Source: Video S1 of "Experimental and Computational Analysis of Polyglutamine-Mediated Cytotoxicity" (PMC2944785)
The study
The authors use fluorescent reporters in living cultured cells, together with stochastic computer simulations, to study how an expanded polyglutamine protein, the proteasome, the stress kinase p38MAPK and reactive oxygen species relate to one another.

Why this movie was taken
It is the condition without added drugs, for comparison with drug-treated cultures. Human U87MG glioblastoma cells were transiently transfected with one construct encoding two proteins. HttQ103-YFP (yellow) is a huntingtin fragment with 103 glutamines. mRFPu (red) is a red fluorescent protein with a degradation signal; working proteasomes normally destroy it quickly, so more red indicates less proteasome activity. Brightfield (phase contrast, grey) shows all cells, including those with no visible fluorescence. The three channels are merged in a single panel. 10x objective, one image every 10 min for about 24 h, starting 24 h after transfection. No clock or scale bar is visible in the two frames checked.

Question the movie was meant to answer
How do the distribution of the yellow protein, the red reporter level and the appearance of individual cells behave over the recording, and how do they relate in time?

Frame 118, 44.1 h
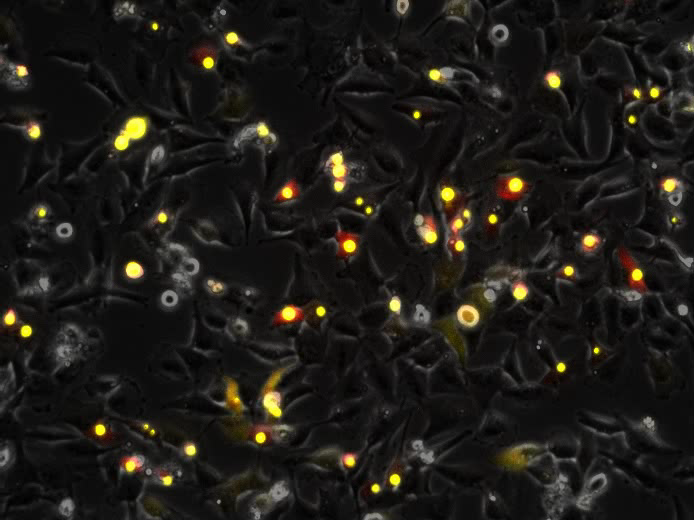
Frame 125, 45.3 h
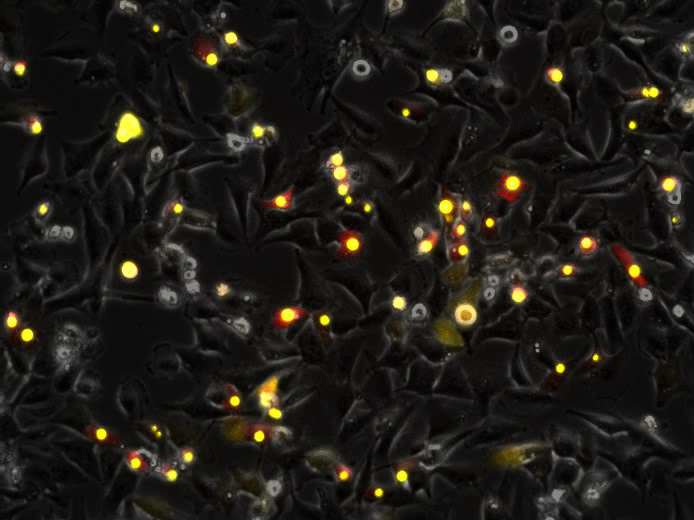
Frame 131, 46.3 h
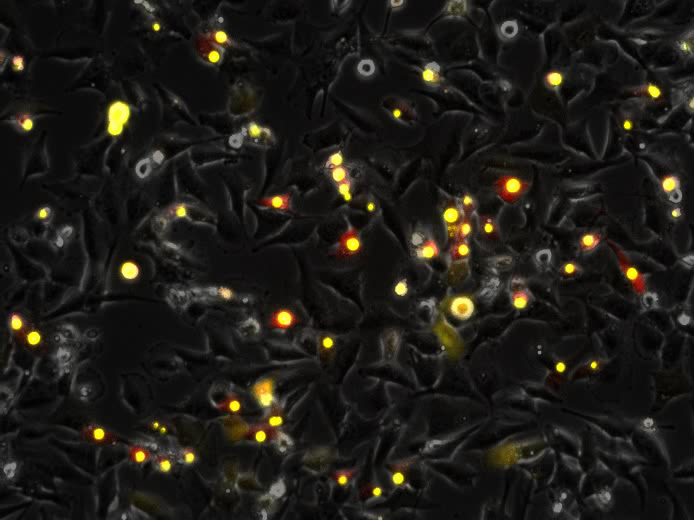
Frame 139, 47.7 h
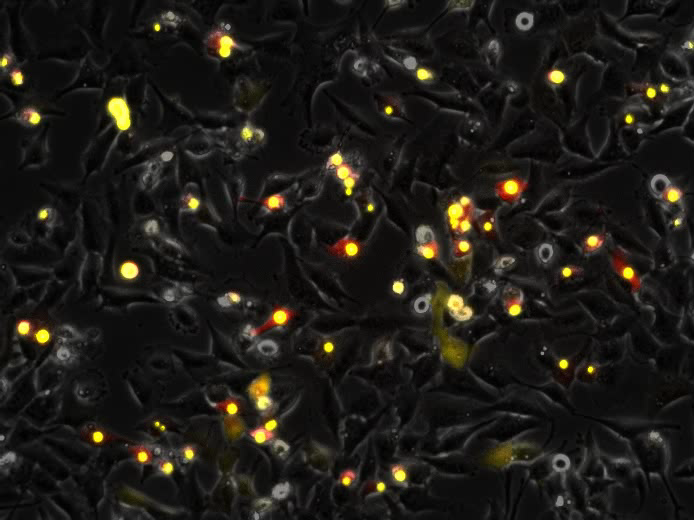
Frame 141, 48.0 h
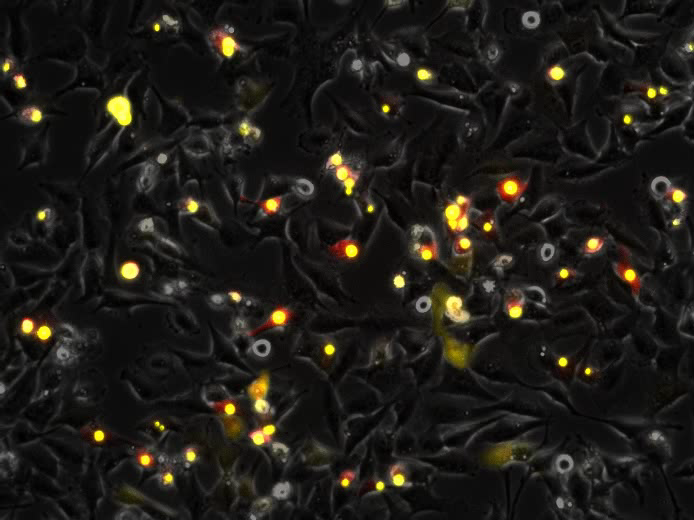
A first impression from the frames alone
A second wave of small YFP foci appears beside a large, old inclusion, then packs against it. Frames: granular YFP gathers from about 43.5 h, resolves into several small foci by 46.1-46.3 h and closes up into a lobed mass by 47.3 h. An existing inclusion usually drains its cell, so separate foci beside one are unexpected. They appear around the time the large inclusion's cell moves against a cluster of other expressing cells, including a dim, speckled YFP cell just below. Inference: renewed synthesis may escape capture and nucleate again, or YFP material may be shed, autophagic, or taken up from a touching neighbour. Contact followed by seeding is speculative but would be the most novel reading.

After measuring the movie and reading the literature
Late huntingtin clumps form beside an old inclusion
In one human glioblastoma cell, out of 54 older clumps followed in this field, a cluster of new small huntingtin clumps appeared about 12 hours after the cell's protein had collapsed into a single large clump, and then packed against that clump while it kept growing; what triggered this is untested.

This is one event in one cell: 1 clear late case among 54 old inclusions followed in the field, and none clear in S4, S6 or S8. Nothing here can show the enclosing membrane, ongoing synthesis or the trigger.

A drained, single-inclusion cell is usually taken as the end point of polyglutamine aggregation. This cell did something more. Followed back in Video S2, the same field without phase contrast, it begins as a spindle-shaped cell with diffuse HttQ103-YFP. It nucleates one inclusion near 30.5 h and is almost emptied of diffuse YFP by about 32 h. For hours it then shows one round inclusion in a red, mRFPu-positive cytoplasm.

From about frame 110 (42.3 h) a glow appears below the inclusion. It is granular by 114-116, resolves into about three small foci, several ring-shaped, by 128-134, and is a lobed mass against the old inclusion by 137-141. Control-subtracted YFP there rises from 1,308 at f112 to 12,695 at f140. Global sharpness hardly changes, so focus alone is unlikely, although local height change may cause the rings. The old inclusion does not shrink, which argues against shedding.

When they first appear the foci lie inside the red cytoplasm and phase outline of the inclusion's own cell. After frame 128 cells overlap and assignment weakens. The dim speckled cell below is not where they begin.

The best reading is continued supply of HttQ103 and new nucleation beside the inclusion as the cell retracted. This inclusion enlarged more than any other of 33 long-tracked ones and had doubled before the foci. That fits high supply, but it is a correlation of one. The inclusion also never stopped growing, so failed capture is not shown.

Contact is not excluded. The cell meets a dim YFP neighbour, a debris-laden cell and then the cluster between frames 88 and 116, just before or as the granule appears. Yet 13 of 41 tracked inclusions had another inclusion close by for an hour or more without a clear new late focus of their own. Distance between inclusions is only a stand-in for contact.

S4 has early satellites within about an hour of nucleation and a few ambiguous companions. The source paper treats inclusion formation as one event; Figs 2, 3 and S2 show no second wave. The idea is not new: in PC12 cells huntingtin fibrils arise only after an inclusion is advanced. What remains new is a single tracked cell in which later aggregates are resolvable foci that join the old inclusion.

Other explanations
1. Contact-triggered seeding or uptake (about 12%). For: A's tail appears to meet a dim YFP neighbour at f88-102, and that neighbour nucleates twin foci at about 98-101; A abuts a debris-laden IB cell at about 106-112, just before the granule; it reaches the central cluster at about 112-116. Against: in 13 of 41 sufficiently long IB tracks another IB stayed within 25 px for at least 6 frames (16 of 41 within 32 px), with at least 24 frames of follow-up, and none was seen to make new late foci of its own among the flagged tracks, all viewed. Limits: IB distance is not membrane contact, and contact with debris or diffuse cells was not counted.

2. Shed from the IB, or autophagic vesicles (about 12%). For: ring profiles. Against: IB area grows; red-minus-green at the rings is no higher than in nearby cytoplasm. Rings also occur in ordinary small foci and may be optical.

3. An overlapping neighbour aggregating for the first time (about 8%). Against: foci start within A's outline before clear overlap, and no diffuse YFP cell is seen there to drain. After f128 cells overlap and each focus is less safely assigned.

4. Focus change alone (about 3%). Against: tenfold rise in summed light with nearly steady global sharpness. Local height change as A rounds may explain rings and some sharpening.

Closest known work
Nearest, PMC4785097 (opened by keyword passages): in PC12 cells expressing Htt exon 1-97Q-EYFP, fibrils up to about 1.5 um arise in the cytosol only after the IB is well advanced, and persist beside it. Same: a later aggregation route after one IB. Differs and left as new: one continuously tracked, already drained cell grows a few foci resolvable at 10x about 12 h later, which pack onto the old IB.

PMC6322900 (opened by keyword passages): HEK cells, HDQ72; small clusters join and compact into the aggresome, and a large aggresome clears most small aggregates even under continued expression. Same: small aggregates joining a large one. Differs: depletion, not late visible foci.

Not opened, abstracts only: PMC8368079 (yeast; threshold concentration and collision drive inclusion growth), PMC3847101 (fibrillar aggregates with perinuclear IBs), PMC6527588 and PMC10939245 (refer to transcellular transfer and seeding).

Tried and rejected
Blend artefact: rejected, foci are in fluorescence-only S2. Clipping as cause of rings: rejected by pixel values. Uncorrected sector sum (about 24,000) rejected: a neighbour's IB entered it; masking halved it. Expected plateau of the old IB as foci grew: not found; area keeps rising. First S4 screen used too high a threshold for that dim movie; its null was discarded. S2 candidate near (345,180): another cell's focus migrating in. The remaining flagged S2, S4 and S6 tracks were then viewed; they gave no clear late case, though a few S4 companions stay ambiguous.

